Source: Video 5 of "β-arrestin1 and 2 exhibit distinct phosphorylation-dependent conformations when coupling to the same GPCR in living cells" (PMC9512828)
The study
The authors compare how the two β-arrestins couple to one receptor, the parathyroid hormone 1 receptor (PTH1R), in living HEK293-derived cells. They use normal β-arrestins, mutants lacking the finger loop (dFLR, a part that inserts into the receptor's intracellular cavity), and cells lacking the receptor kinases GRK2, 3, 5 and 6.

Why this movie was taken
It is one of six live confocal movies of these conditions. The caption gives only the number; from the likely order this is β-arrestin2-dFLR in cells lacking both native β-arrestins, but the exact arrestin and cell line are not confirmed. Blue is PTH1R-CFP, green is β-arrestin-YFP, red is Rab5-mCherry (early endosome marker). In these experiments cells receive 100 nM PTH(1-34), a receptor agonist; the moment of addition in this movie is not stated. Single merged view, 27 frames, printed clock 0 to 780 s (about 30 s per frame). Scale bar 10 µm.

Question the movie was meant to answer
Does the distribution of receptor, β-arrestin and Rab5 change over time with agonist, and if so where?

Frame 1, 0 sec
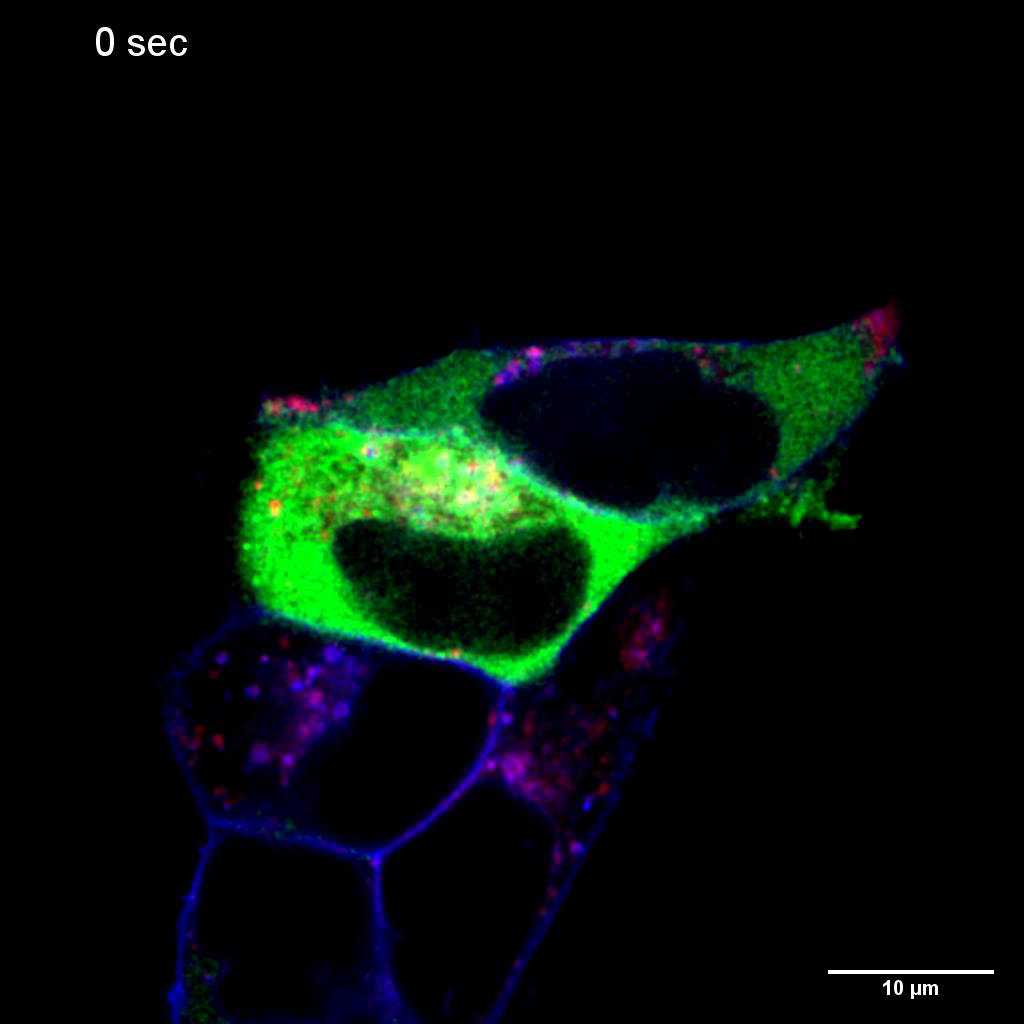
PTH1R is a class B G-protein-coupled receptor that sits in the plasma membrane. In other work, PTH binding drives Gs signalling and GRK phosphorylation of the receptor tail. β-Arrestin then leaves the cytosol, binds that tail and can insert its finger loop into the receptor's intracellular cavity. Arrestin helps pass the receptor to clathrin-coated pits and then to Rab5 early endosomes, often staying bound. If this is the finger-loop mutant, as seems likely, the movie asks whether tail binding alone can support recruitment and co-internalization.

At the first time point, β-arrestin looks mostly unengaged: it fills the cytosol of two adjoining cells, very strongly in one, and is largely excluded from both nuclei. That exclusion fits β-arrestin2, which carries a nuclear export signal, but does not prove its identity. PTH1R lines the cell borders, most clearly in the lower neighbours, which have little or no detectable arrestin and so report receptor behaviour with little tagged arrestin. PTH1R also occupies internal vesicles there, some shared with Rab5, probably from constitutive uptake or biosynthetic traffic. In the brightest cell, all three signals overlap beside the nucleus, but abundant cytosolic arrestin makes true binding hard to judge. Because the time of PTH addition is unknown, this may not be a strictly resting state.

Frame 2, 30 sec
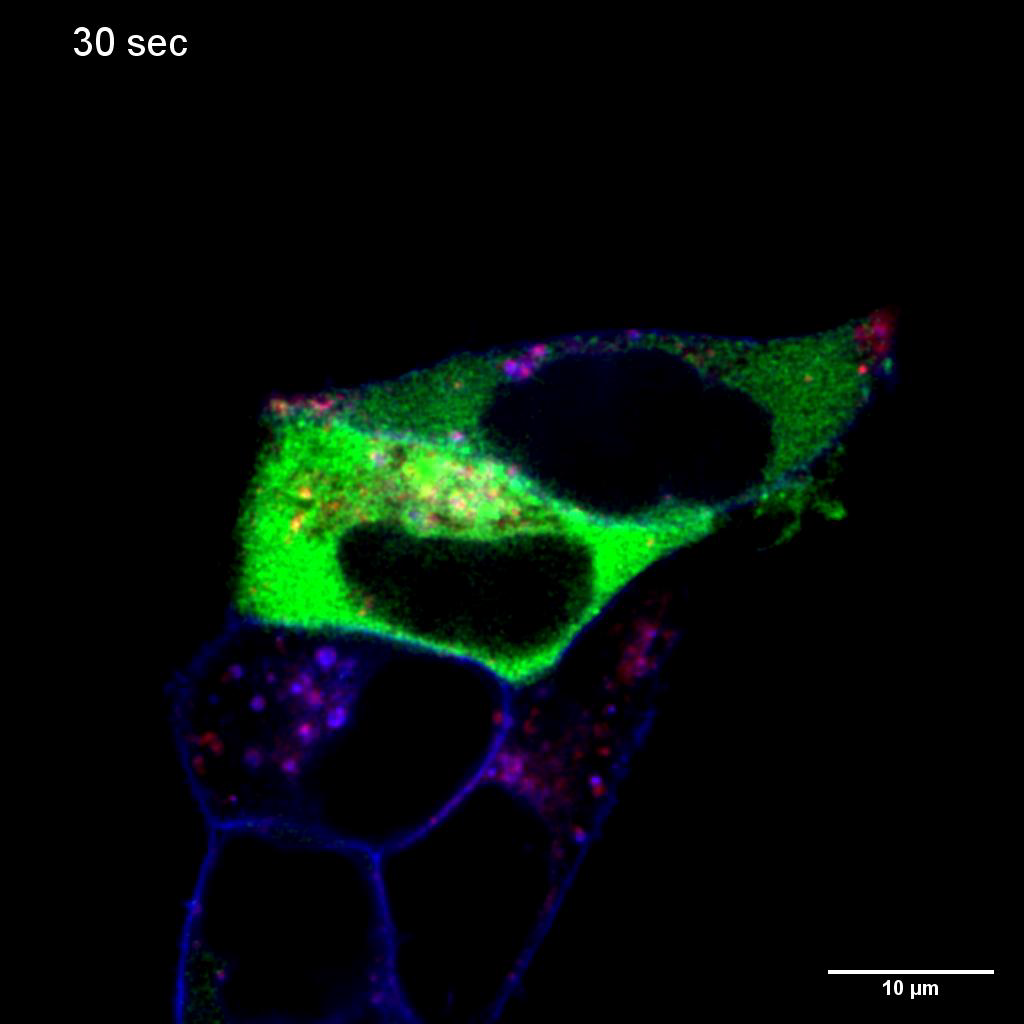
Β-Arrestin has not detectably redistributed in these 30 seconds. It still fills the cytosol of both expressing cells and stays out of their nuclei, with no new membrane enrichment or cytosolic depletion. The dimmer cell is the better test, because a modest membrane signal would be hard to see against the other's dense cytosolic pool. The arrestin-PTH1R overlap at their shared border was already there at 0 s, so it is not a new response.

What does change is the endosomes. Rab5 structures in the bright cell occupy different positions, and PTH1R vesicles in the arrestin-poor lower-left neighbour have rearranged and look more discrete. This is probably ordinary microtubule-based transport, with vesicles also entering and leaving the optical section, rather than a burst of uptake, since PTH1R still lines the borders. The arrestin-filled protrusions beside the upper cell also reshape, probably through actin remodelling. This steadiness could mean PTH is not yet present or that recruitment is weak or slow.

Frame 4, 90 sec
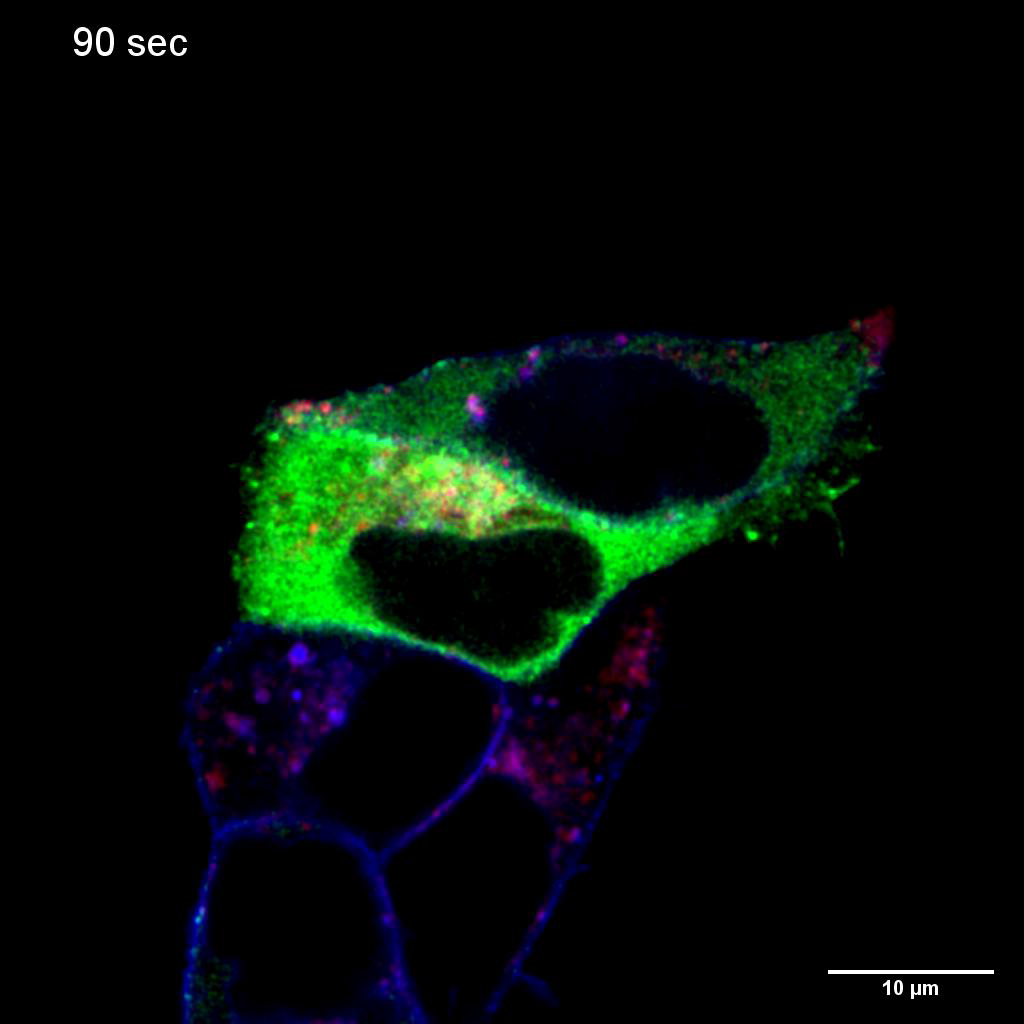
Β-Arrestin now appears to be gathering at the plasma membrane, the first sign in this movie of an agonist response. It starts between 30 and 60 s in more than one cell. By 60 s arrestin spots overlap PTH1R along the outer border of the faintly expressing lowest cell, and beads also appear on the brightest cell's free edge, where almost none stood out at 30 s. At 90 s the beads persist, spots dot the dimmer cell's free edge, and arrestin-bearing protrusions extend. The low expresser gives the cleanest view because little free arrestin hides its spots, not because it clearly responds first.

This timing fits PTH-activated receptors being phosphorylated by GRKs and capturing arrestin, with the spots perhaps marking clathrin-coated pits. If this is the finger-loop mutant, tail binding may be enough for this step. The cytosol also dims, but bleaching can explain that. A focus shift could expose protrusions, yet it does not readily explain new spots on several cells at once. PTH1R still lines the borders and Rab5 endosomes show no clear arrestin gain, so recruitment is visible but arrestin–receptor internalization is not yet.

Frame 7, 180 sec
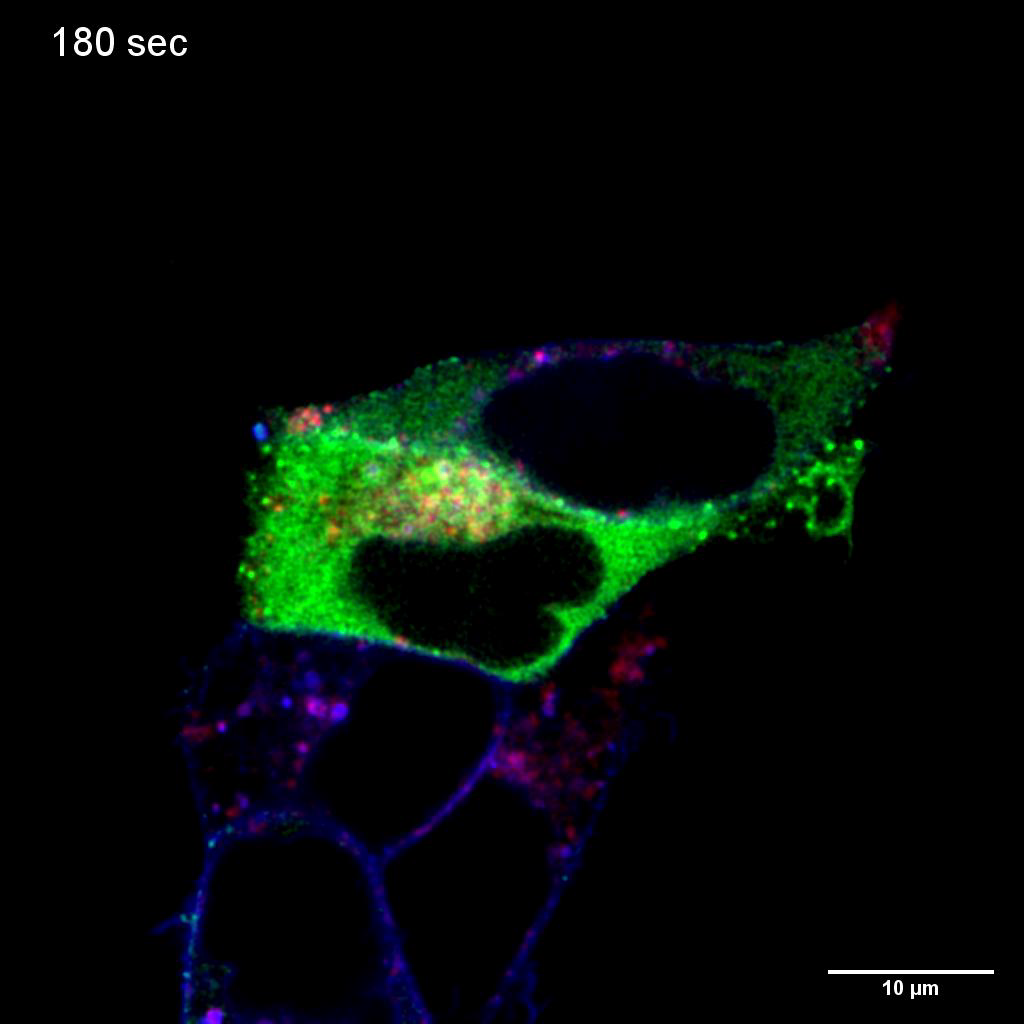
Β-Arrestin recruitment is sustained and still building: spots on the lowest cell's PTH1R-lined border roughly double in total contrast between 60 and 180 s, and discrete puncta stay along the free membrane of both strong expressers. Most arrestin is still cytosolic, probably because these cells express far more arrestin than receptor can capture.

Receptor is now beginning to leave some surfaces. On the free border of the arrestin-poor left neighbour, PTH1R drops by about 40% between 90 and 180 s, while its contact with the right neighbour loses under a tenth, so bleaching alone does not explain it. Uptake is likely, though a tilting edge could contribute. In the lowest cell a PTH1R–Rab5 vesicle without obvious arrestin comes into view at 180 s near its base. In the brightest cell, small Rab5 structures appear just inside the free edge near the arrestin puncta, from about 120–150 s. Dense cytosolic arrestin prevents calling co-internalization there, and vesicles drifting through focus could look similar.

The arrestin-decorated protrusions fold into a loop, probably an actin-driven ruffle, whose brightness may partly reflect folded membrane.

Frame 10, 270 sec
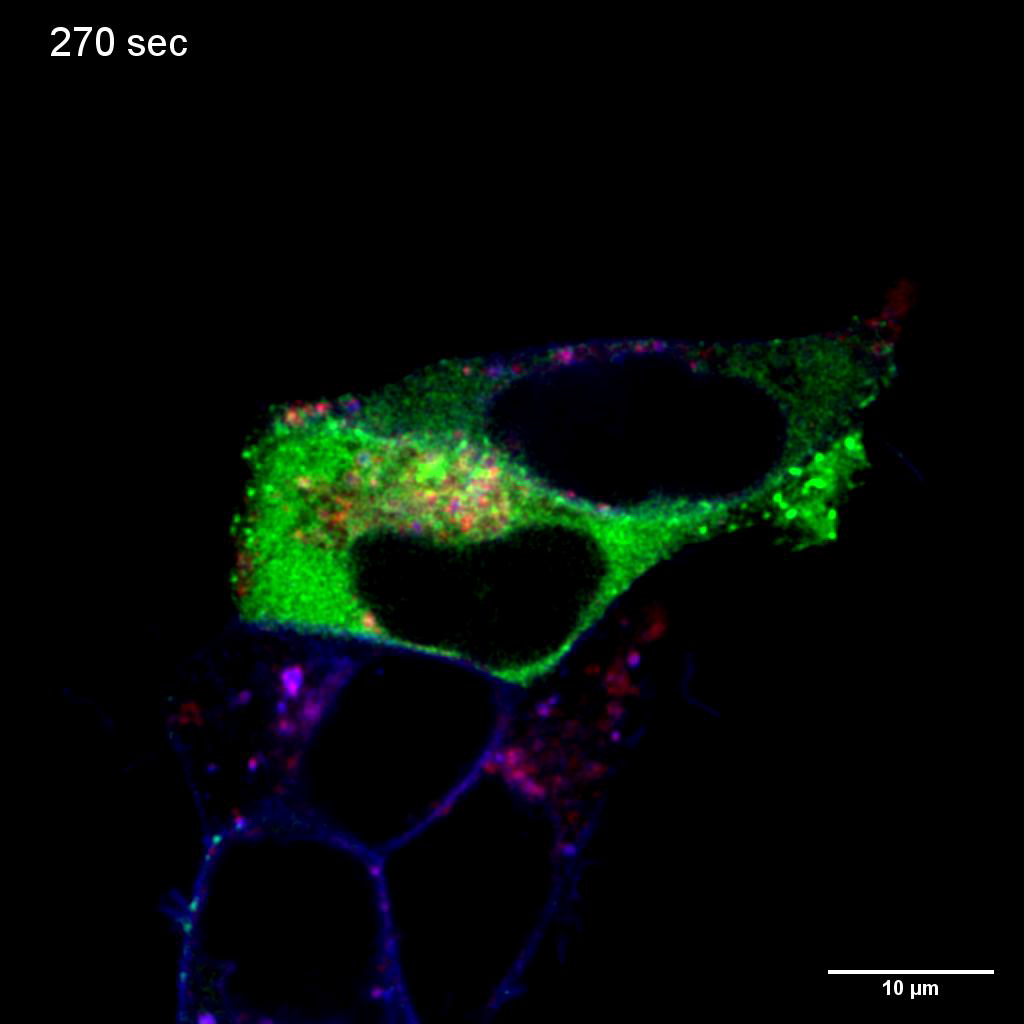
PTH1R is leaving free plasma membrane while β-arrestin stays behind at the surface. By 270 s the arrestin-poor left neighbour's free border has lost more than half the PTH1R it had at 180 s, and about half goes from the right neighbour's free border between 210 and 270 s. Their mutual contact changes much less. This points to uptake from exposed membrane, perhaps because PTH or the endocytic machinery reaches tight contacts poorly, although thin membrane tilting out of focus could exaggerate it. In the left neighbour PTH1R–Rab5 vesicles draw together, consistent with clustering or fusion and requiring little tagged arrestin.

In the lowest cell, arrestin spots still sit with PTH1R on the outer border and have not clearly become fewer, while the PTH1R–Rab5 vesicle near the base carries no obvious arrestin.

Inside the brightest cell, vesicles beside the nucleus spread toward the free edge and leave a patchier, arrestin-poor zone around some Rab5 structures. The compact arrestin-rich patch among them has been present since the start and now stands out as the surrounding signal falls; it is probably not formed by this response.

The looped ruffle closes into a compact, arrestin-studded patch, probably by actin-driven folding.

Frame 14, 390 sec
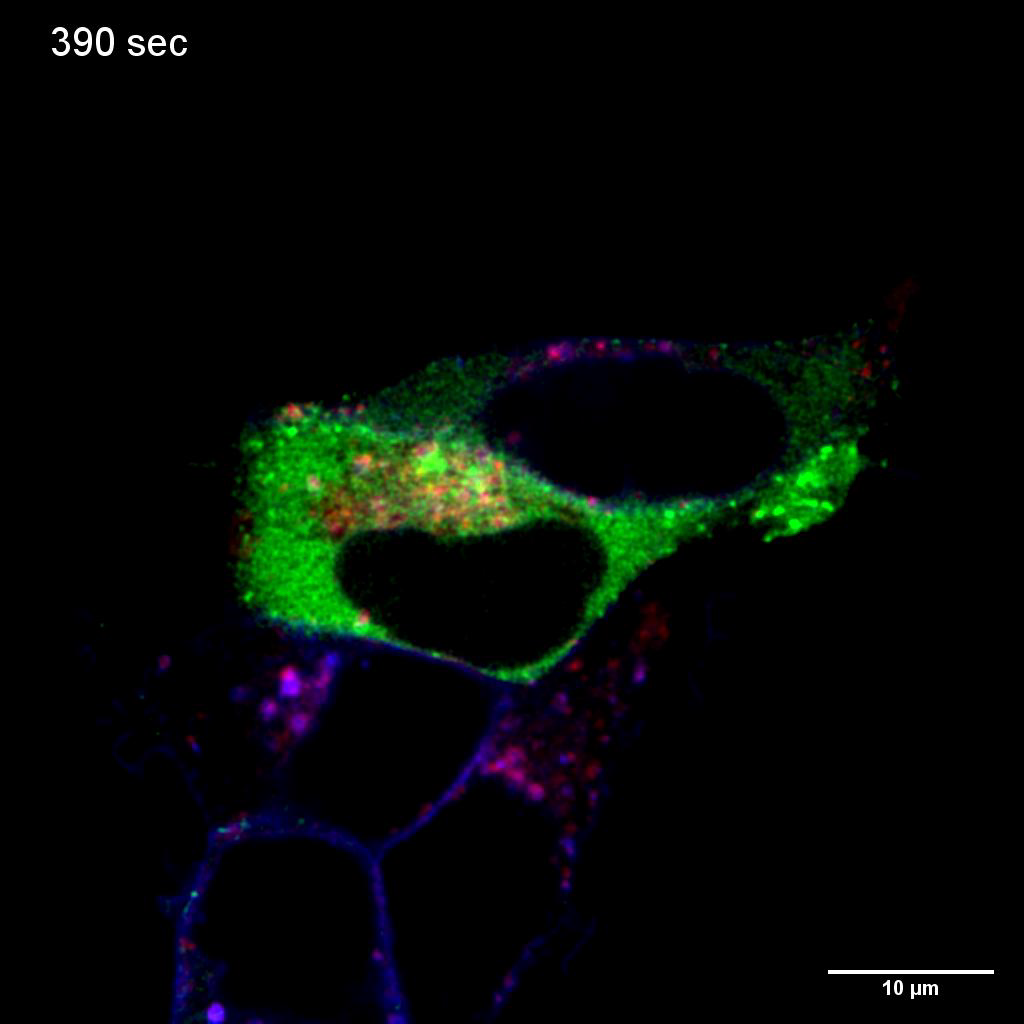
The lowest cell now separates receptor from arrestin most clearly: PTH1R accumulates in Rab5 vesicles while arrestin remains on the border. No PTH1R–Rab5 overlap was detectable in its cytoplasm and borders through 150 s, but several vesicles share both markers from 300 s and reach about 2 µm² in section by 330 s, with little or no arrestin. Recent uptake is the likeliest reading, although vesicles drifting into focus could add to it. Its arrestin spots stay strong to 360 s, then weaken by 390 s, with a few left at the upper corner close to Rab5.

The right neighbour's free border continues to lose PTH1R, falling to roughly a third of its 210 s level by 390 s, while its contact with the left neighbour holds. In that left neighbour, PTH1R–Rab5 vesicles resolve into several larger round bodies, probably through clustering or fusion. Neither cell shows much arrestin.

In the brightest cell, the free edge carries few sharp beads by 390 s, while arrestin spots lie just beneath it near the upper corner from about 330 s. These may be newly internalized carriers, though tilted membrane cut by the optical section would look similar.

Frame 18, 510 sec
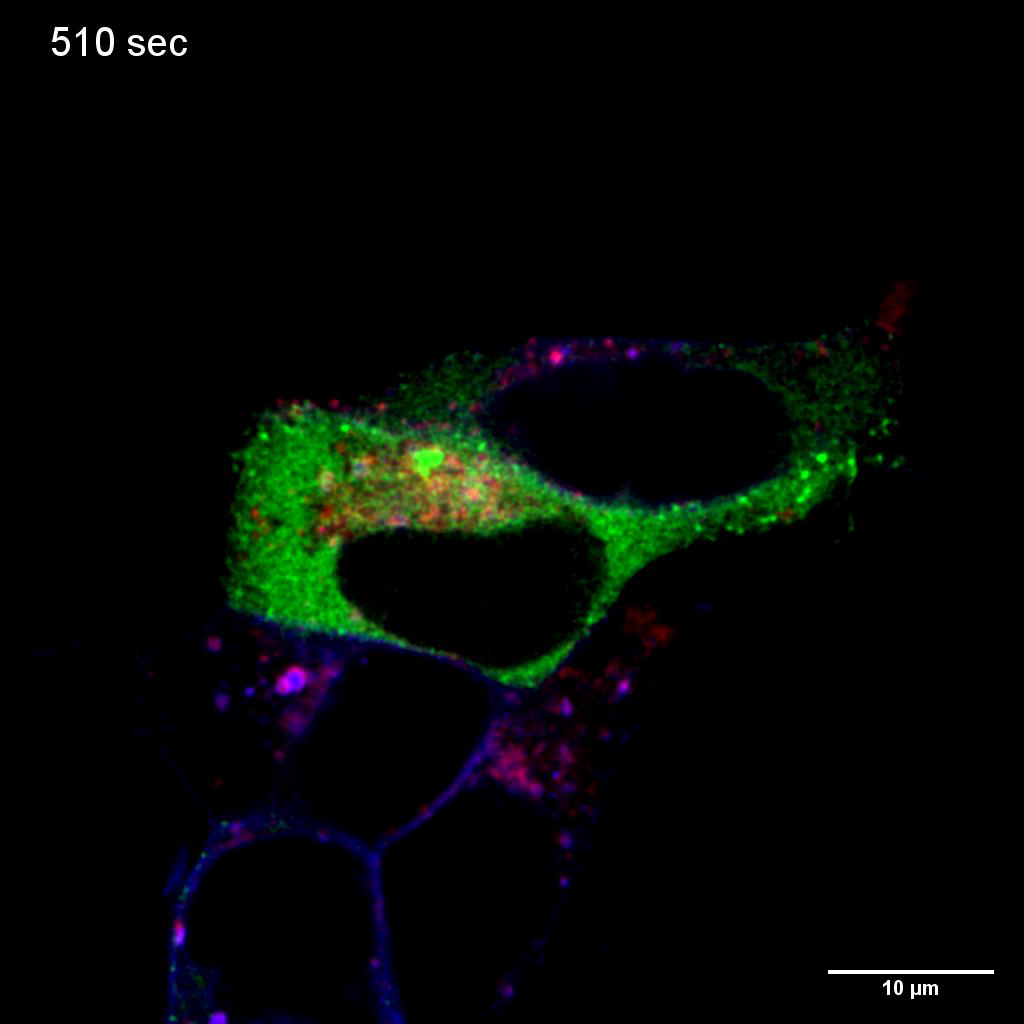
Β-Arrestin still shows no clear transfer into Rab5 endosomes, and its surface sites are sparse but not simply vanishing. The brightest cell's free edge regains a few beads by 480 s, so sites probably assemble and disperse. The lowest cell's outer-border spots are fainter by 510 s; dissociation from receptor could do this, but bleaching or a focus shift could contribute.

Receptor does reach endosomes there: the lowest cell gains a strong PTH1R–Rab5 vesicle at its outer border at 450 s, beside surviving arrestin spots yet without arrestin of its own. Receptor may therefore be carried inward after arrestin lets go, or without it. In the arrestin-poor left neighbour, several PTH1R–Rab5 bodies give way to one prominent vesicle, probably through fusion, with others leaving focus.

The perinuclear arrestin patch sharpens from 450 s into a compact body that excludes Rab5 and PTH1R relative to its surroundings. This makes an ordinary early endosome unlikely; it could be an arrestin aggregate or an unlabelled compartment.

The arrestin-studded ruffle unfolds into a band beneath the upper cell. It dims but keeps puncta, supporting folding as part of its earlier brightness.

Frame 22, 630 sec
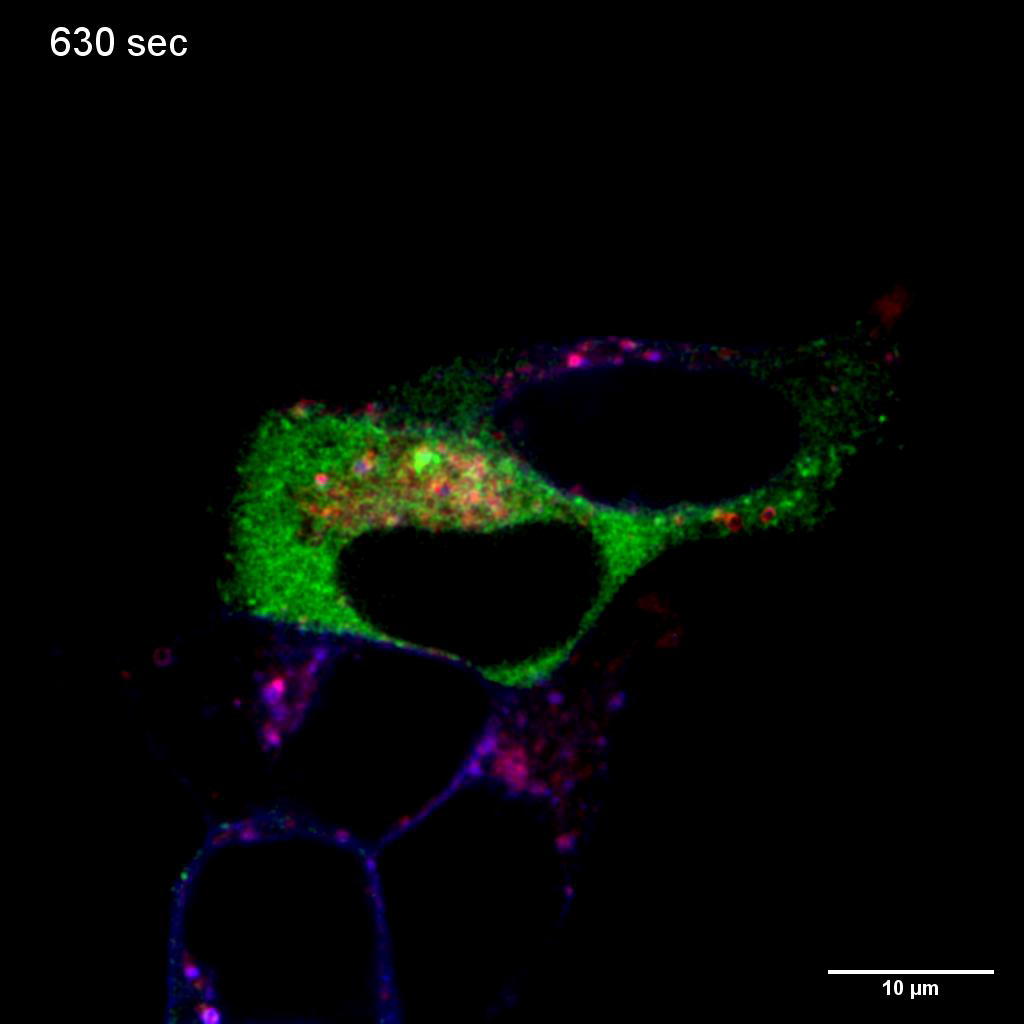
Rab5 rings now light up inside the arrestin-rich band where the ruffle had folded. A faint one is visible at 540 s, and at least two are distinct by 570 s and brighten through 630 s as nearby arrestin puncta weaken. Their Rab5 rims carry no clear matching arrestin or PTH1R. Formation where a ruffle collapsed suggests macropinosomes, which acquire Rab5 early in other cells (PMC2726762), but endosomes entering the section would look similar.

β-Arrestin at the surface remains sparse and changeable: the brightest cell shows beads along its upper corner at 540–570 s, and these fade by 630 s. Sites may be assembling and dispersing, or tilted membrane may be passing through focus. The lowest cell keeps a few arrestin spots on its PTH1R-lined border, while PTH1R–Rab5 vesicles without obvious arrestin lie just inside it and near its base.

Hollow Rab5 rings also appear in the arrestin-poor left neighbour, whose prominent PTH1R–Rab5 vesicle gives way to smaller ones, perhaps by fission or drift out of focus.

The perinuclear arrestin body stays bright but is somewhat smaller, and from 540 s some PTH1R and Rab5 overlap it, probably from neighbouring vesicles in the section.

